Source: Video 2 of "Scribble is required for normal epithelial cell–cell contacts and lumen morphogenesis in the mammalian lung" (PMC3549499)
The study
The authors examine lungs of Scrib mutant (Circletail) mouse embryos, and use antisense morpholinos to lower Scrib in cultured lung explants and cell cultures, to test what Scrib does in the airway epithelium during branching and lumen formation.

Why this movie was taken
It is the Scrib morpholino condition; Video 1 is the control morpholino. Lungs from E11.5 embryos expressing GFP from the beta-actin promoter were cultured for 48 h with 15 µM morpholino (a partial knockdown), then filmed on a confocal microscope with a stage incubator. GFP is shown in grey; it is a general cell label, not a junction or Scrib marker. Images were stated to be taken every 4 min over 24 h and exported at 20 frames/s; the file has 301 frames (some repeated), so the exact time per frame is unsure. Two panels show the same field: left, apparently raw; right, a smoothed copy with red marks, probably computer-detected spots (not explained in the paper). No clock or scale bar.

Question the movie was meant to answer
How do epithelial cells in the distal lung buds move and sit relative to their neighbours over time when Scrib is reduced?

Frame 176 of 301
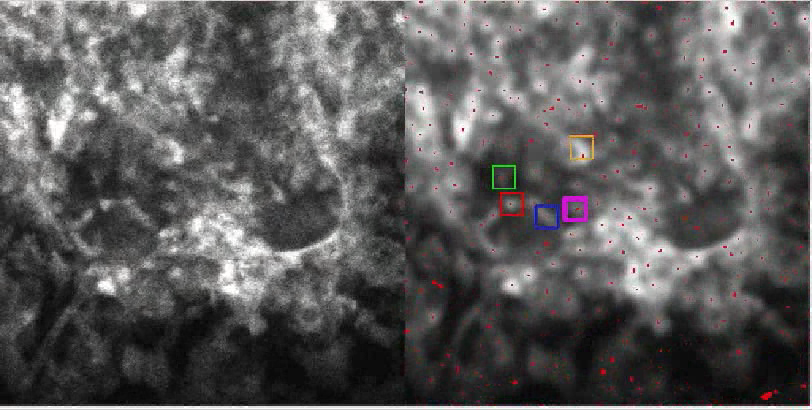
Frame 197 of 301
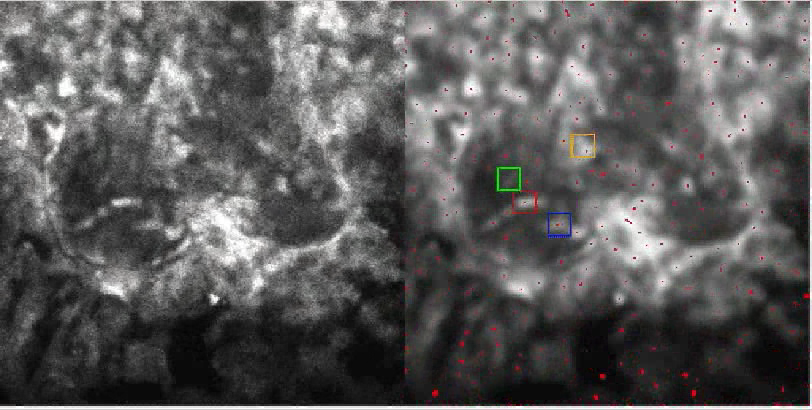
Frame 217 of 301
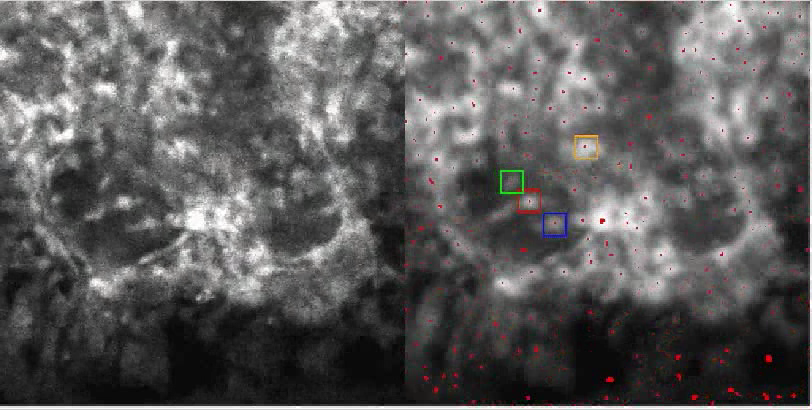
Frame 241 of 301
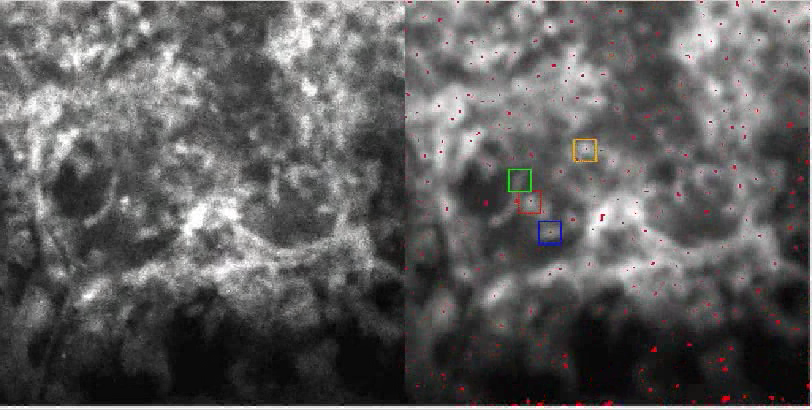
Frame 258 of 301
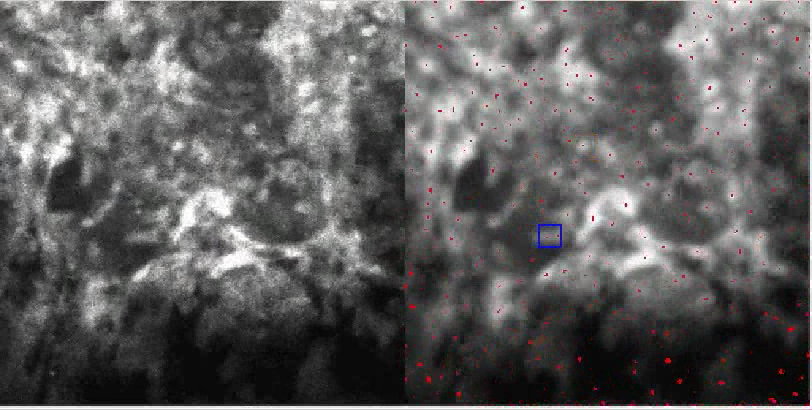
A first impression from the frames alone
Thin GFP-positive bars inside the dim lobe join into a dome, break, regroup into a differently oriented arc, and end as a bar-with-bead and rounded bodies. Frames show bars forming a dome (about 172-181), separating (189-197), linking into a strand (206-215), then a new arc facing the flank-side dark space (223-258), and finally a straight bar with a bead beside separate rounded bodies (275-301). They stay thin and sharp within otherwise dim tissue, unlike the blocky mesenchymal texture. Established knowledge: distal lung epithelium is pseudostratified, and its cells can appear as thin columns or rounded bodies as they cycle. Inference: these may be sparse, brighter epithelial cells changing tilt and neighbours in a dim epithelium, apposed edges of a slit-like lumen opening and closing, or a folded sheet crossing the section. The first reading would be visible cell rearrangement under low Scrib, but GFP is not a junction marker and depth is uncontrolled.

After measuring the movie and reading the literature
One bright bar changes partners in lung bud
In one lung bud with less Scribble, one bright thin bar out of four (probably an elongated cell) joins one neighbour and later another, which fits the cell shifting already reported, but similar joins and breaks are also counted in the single control bud.

What the evidence does not show comes first. There is one knockdown bud, one control bud, one optical plane and no junction, membrane or nuclear marker. Depth is untested: my earlier correlation check does not respond to synthetic blur, so it cannot rule out focus change. Dependence on Scrib is not shown: bright points also join and break in the control, in 18 of 163 pairs, against 8 of 27 and 9 of 49 in the two Scrib-MO lobes and 3 of 46 in mesenchyme. That counter uses overlapping windows and missed the visible L-U join, so the difference should not be used.

What is seen is narrower than the first report. Four thin bars lie in the left lobe. One of the four, the left bar, changes apparent partner: it joins the middle bar at 204-216, separates, and is continuous with a short upper bar at 236-280. The join at 224-228 was brief and broke at 232, and left-middle contrast returns to about zero at 240-244. The dome never closes. The 'new arc' is the old left bar, tilted from about 29 to 50 degrees, plus the upper bar; the final bar is the same body and its bead is one end. Frames 282-301 are copies of 281, so the rounded body rests on about seven frames.

Are the bars cells? Probably (0.6). The authors' boxes ride two of four bars: red within 4 px of the middle bar in 9 of 9 readable frames, blue within 6.5 px of the right bar in 10 of 10; random points do so in 2.4% and 5.7%. This shows the authors treated them as cells; since both methods seek bright maxima, it is not proof. A lumen edge or fold (0.2) fits the tangential arrangement, and growth through the plane (0.15) fits the faster loss of pattern inside this lobe. Morpholino fluorescence is unlikely for bars, because Fig. 7 shows it as round puncta.

The paper already reports the general result: distal cells shift and change neighbours under Scrib morpholino, with the same bud in Fig. 4. Figs 7, 8 and S5 show the cyst knockdown and protein levels, not these bars. In kidney bud tips neighbours part without any knockdown. What is left as new is a description of one bar in a later stretch of a published movie. Z-stacks with a membrane marker in several control and knockdown buds would decide cell from edge, and whether Scrib matters.

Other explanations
(1) Lumen-facing edge, slit-like lumen or fold crossing the section: 0.2. For: tangential arrangement; the arc borders a darker space (about 40-45 grey levels at 210-281 against about 51-70 in the dim zone; earlier, at 170-190, the difference was smaller, 52-53 against 61-65). Against: bars part with gaps, and the authors boxed 2 of 4 as cells.
(2) Slow depth change or growth through the plane produces the joins: 0.15. For: no z-stack; lobe pattern decorrelates more than its surroundings (frame 166 against 214: 0.14, versus 0.53 mesenchyme and 0.61 right lobe). Against: no sharpness step. The correlation test first used against this rival is withdrawn. It may also contribute to the main explanation.
(3) Fluorescein-tagged morpholino or debris: 0.05. The tag is listed. Against for bars: in Fig. 7 A-D the morpholino signal is small round puncta. This does not exclude it for the bead and rounded body.
(4) Mitotic rounding at 275-281: possible; too few frames, no division seen.

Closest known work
PMC3549499 (source; opened) is nearest: same movie, same claim of neighbour shifting. Left as new: only the description of a later stretch in which 1 of 4 bars changes apparent end-to-end partner.
PMC4760680 (passages opened): wild-type and Ret/Etv4 mosaic cells in kidney ureteric bud tips; neighbours part, and dispersal at mitosis is described. Same kind of rearrangement; different organ, clonal labels, no Scrib. Shows it can be normal in another organ.
PMC6414680 (passages opened): postnatal lung slices, mobile epithelial cells, cell extension round an airspace; different stage, no knockdown.
PMC10300433 and PMC10112963: search openings only, mammary bud bifurcation with cell motility.

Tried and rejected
Lagged correlation as a focus test: failed calibration against synthetic blur, withdrawn. Mask tracking through joins: labels swap or leak. Elongated-object count: 1-4 left lobe, 0-4 right lobe, 1-5 control, no excess under Scrib MO. Join/break pair count: fraction higher in the left lobe (8 of 27) than control (18 of 163), but overlapping windows, shared points, inverted contrast and a missed known event make it unusable for a difference. U before about 208: a followed point exists, but I do not claim it is the same bar. Literature searches gave no closer case than the source. Not possible here: z-stacks, membrane label, more control buds.

